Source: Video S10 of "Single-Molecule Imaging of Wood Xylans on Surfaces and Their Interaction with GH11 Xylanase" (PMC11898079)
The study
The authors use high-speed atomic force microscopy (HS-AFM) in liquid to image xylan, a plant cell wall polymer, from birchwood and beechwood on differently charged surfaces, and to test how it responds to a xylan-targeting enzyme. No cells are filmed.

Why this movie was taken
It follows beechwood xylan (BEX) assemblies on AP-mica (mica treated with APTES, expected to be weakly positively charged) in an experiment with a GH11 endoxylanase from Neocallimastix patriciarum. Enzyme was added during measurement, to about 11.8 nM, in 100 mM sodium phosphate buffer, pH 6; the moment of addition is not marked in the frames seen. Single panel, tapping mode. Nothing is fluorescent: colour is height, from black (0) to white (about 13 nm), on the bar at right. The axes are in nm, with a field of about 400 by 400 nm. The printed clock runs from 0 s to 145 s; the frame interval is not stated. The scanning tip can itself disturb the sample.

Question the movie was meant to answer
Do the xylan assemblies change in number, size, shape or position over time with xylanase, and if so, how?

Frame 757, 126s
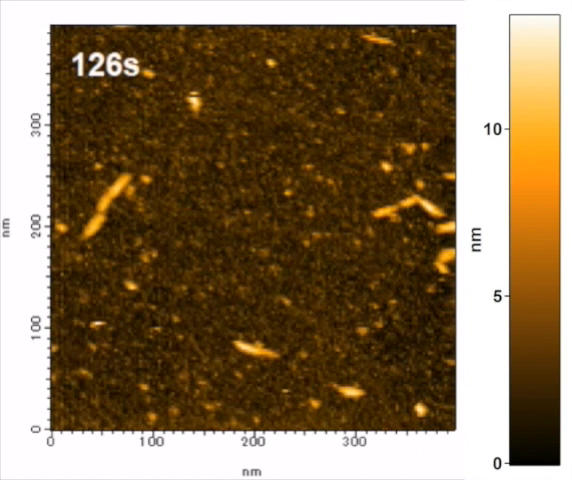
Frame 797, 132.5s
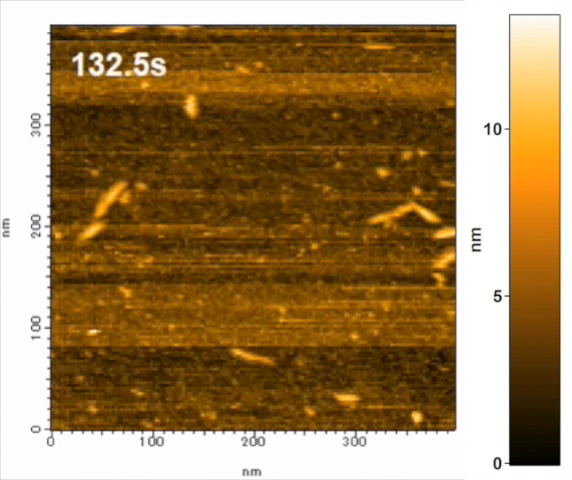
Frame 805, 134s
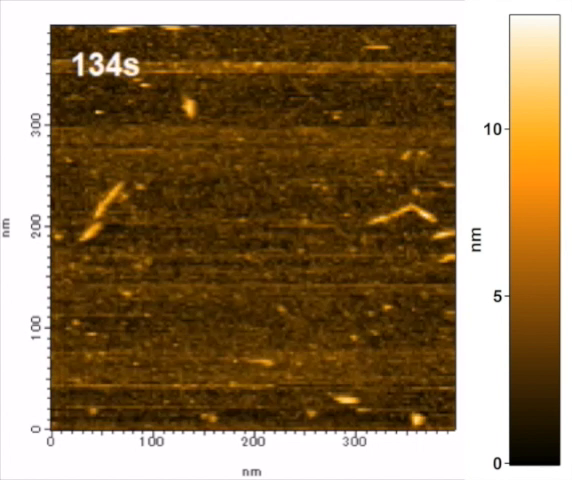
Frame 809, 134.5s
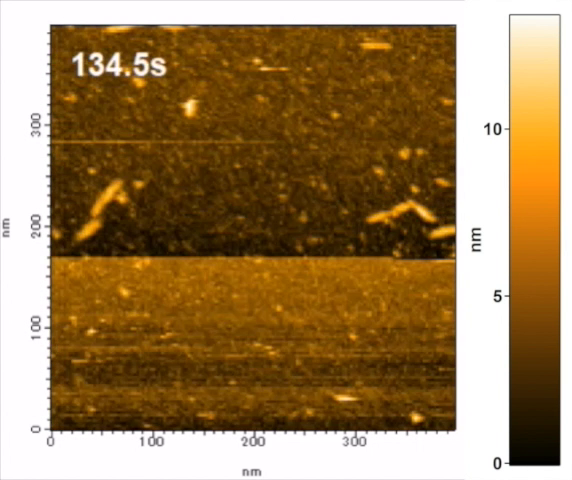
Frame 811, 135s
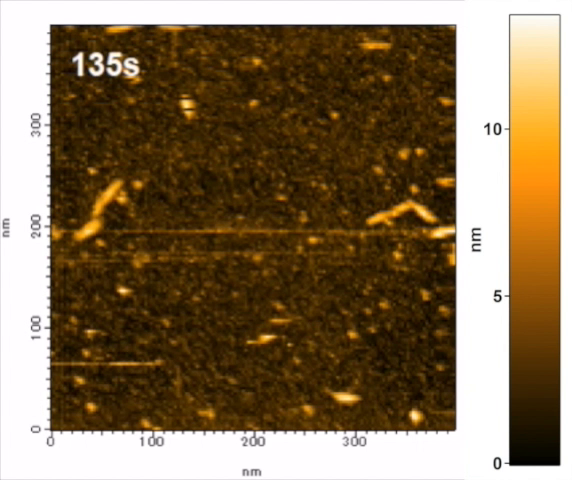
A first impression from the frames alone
Three long-lived assemblies far apart change within about 4 s, around a burst of disturbed scans. Seen: at 132.5-135 s the scans carry strong bands and a height step. The diagonal pair's joint opens and its lower rod turns, the isolated rod breaks up (gone by 135.5 s), and the tethered piece leaves its roughly 60 s site by 136.5 s. All three had held position for tens of seconds or longer. Inference: a shared trigger is likely, such as a force change, a liquid disturbance, or possibly the unmarked enzyme injection. If injection happened here, most xylan loss came before enzyme, which would change how the movie is read. The disturbed scans near 96-99.5 s are another candidate moment.

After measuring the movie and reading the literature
Xylan rods shift during a disturbed scan
In one roughly three-second run of disturbed scans, one of eight tracked xylan pieces swivelled and another broke up and vanished, with a third moving just afterwards; a tip or liquid disturbance is the likeliest cause, but the force was not recorded.

The test that would settle the cause, comparing force and feedback channels with the injection log, cannot be run from the movie. The test that could be run, whether xylan loss follows disturbed scans across the movie, does not clearly support a link: 25 of 30 loss peaks fall outside disturbed windows, and the area-based p value is 0.017 or 0.083 depending on threshold. What follows concerns one burst.

That burst is real. From 132.0 to 134.7 s the scans are heavily banded, the longest such run. Comparing clean scans before and after, 3 of 8 tracked regions changed beyond all 23 of their own earlier windows and 5 did not. The lower rod of the diagonal pair turned from 52.5 to 38.9 degrees between 132.0 and 132.7 s and stayed turned, with no loss of area. The isolated rod began to break at 133.0 s and was gone by 135.7 s. The tethered piece moved 1-2 s after clean scanning resumed and moved again near 143 s, so its link to the burst is uncertain. A right-edge piece that seemed to break is within its usual variation.

A mechanical, feedback or liquid disturbance that loosened weakly held pieces is the best reading, at about 55%. Drift more than doubled from 125 s, and the diagonal joint had thinned by about 30% beforehand. Against it, the similar burst at 127 s moved neither rod, although the isolated rod's area fell by about 10%, and large losses at 62-63 and 90 s had no such burst. Higher tip force, and enzyme as the cause of thinning, are untested.

First enzyme addition at 132 s is unlikely. Assembly area had already fallen 71%, small spots rise without a step, and loss does not accelerate afterwards. Since the tip may also remove xylan, this argues against the idea without dating the injection.

No other movie gives a measured repeat. S7 looks similar by eye; S12, without enzyme, kept its assemblies through smoother bands.

The source paper already describes stepwise break-down in this movie and names tip distortion as a possible cause. Figs 3, 4, S3 and S5 do not show this burst. Disruption of binding by HS-AFM scanning is known. Only the timing in one burst is added, so this is best treated as a likely measurement disturbance to exclude before counting enzymatic events.

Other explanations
1. Liquid disturbance without first enzyme (touching the cell, second addition): about 20%. Fits bands and drift; not separable without a log.
2. Independent events that clustered: about 20%. The tethered piece may well be independent: it moves after the burst and is habitually mobile. For the two rods together chance is less likely, but this is one burst chosen because it looked striking.
3. First enzyme injection at about 132 s: about 5%. FOR: bands and drift are what adding liquid might cause. AGAINST: assembly area in a fixed window had already fallen from 7560 to 2175 px (71%, 12 to 5 objects) by 131.7 s, and only to 2021 px after (tip loss and movement included, so earlier loss does not by itself prove enzyme); persistent small spots rise steadily from 16 to about 50 with no step. The immediate change also differs from the tens of seconds of shrinkage in Fig. 3 and S5.
4. Detached xylan on the tip caused the bands: unlikely as initiator, since bands appear in the 132.0 s scan with both rods intact; may contribute later.
5. Pure image artefact: rejected for 3 of 8 regions, which stay changed in clean scans.

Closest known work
PMC11898079 (source, opened): same movie, stepwise break-down and tip distortion both already proposed. Left as new: only the timing of two rod changes (plus one uncertain) against one disturbed run. PMC7496922 (opened, passages): HS-AFM scanning disrupts streptavidin-biotin, depending on line rate and setpoint; same principle, different system, steady scanning rather than a burst. PMC10823521 and PMC13010264: seen in search results only, not opened.

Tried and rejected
- Movie-wide link between disturbance and loss: threshold dependent, 25 of 30 loss peaks outside; not claimed.
- C-piece as a fourth affected object: dropped, within its own null.
- 'The 127 s burst changed nothing': narrowed. Lower diagonal rod and isolated rod stayed within their nulls, but rod area fell about 10%, the lower-right rod scored 0.010 against a null max of 0.009, and the top-right rod crossed its threshold at 123-129.7 s, beginning before the burst.
- Height change on the colour bar: object height and noise rise together (r = 0.98) and jump between scans, as per-frame autoscaling would give (inference); sizes were normalised to V.
- Transient-streak count as injection marker: no clear step.
- PCA angle of V: flips through segmentation; not used.
- Automatic S9/S11 comparison: unusable.
- 96-99.5 s as injection: coincides with display jumps; no large loss there.

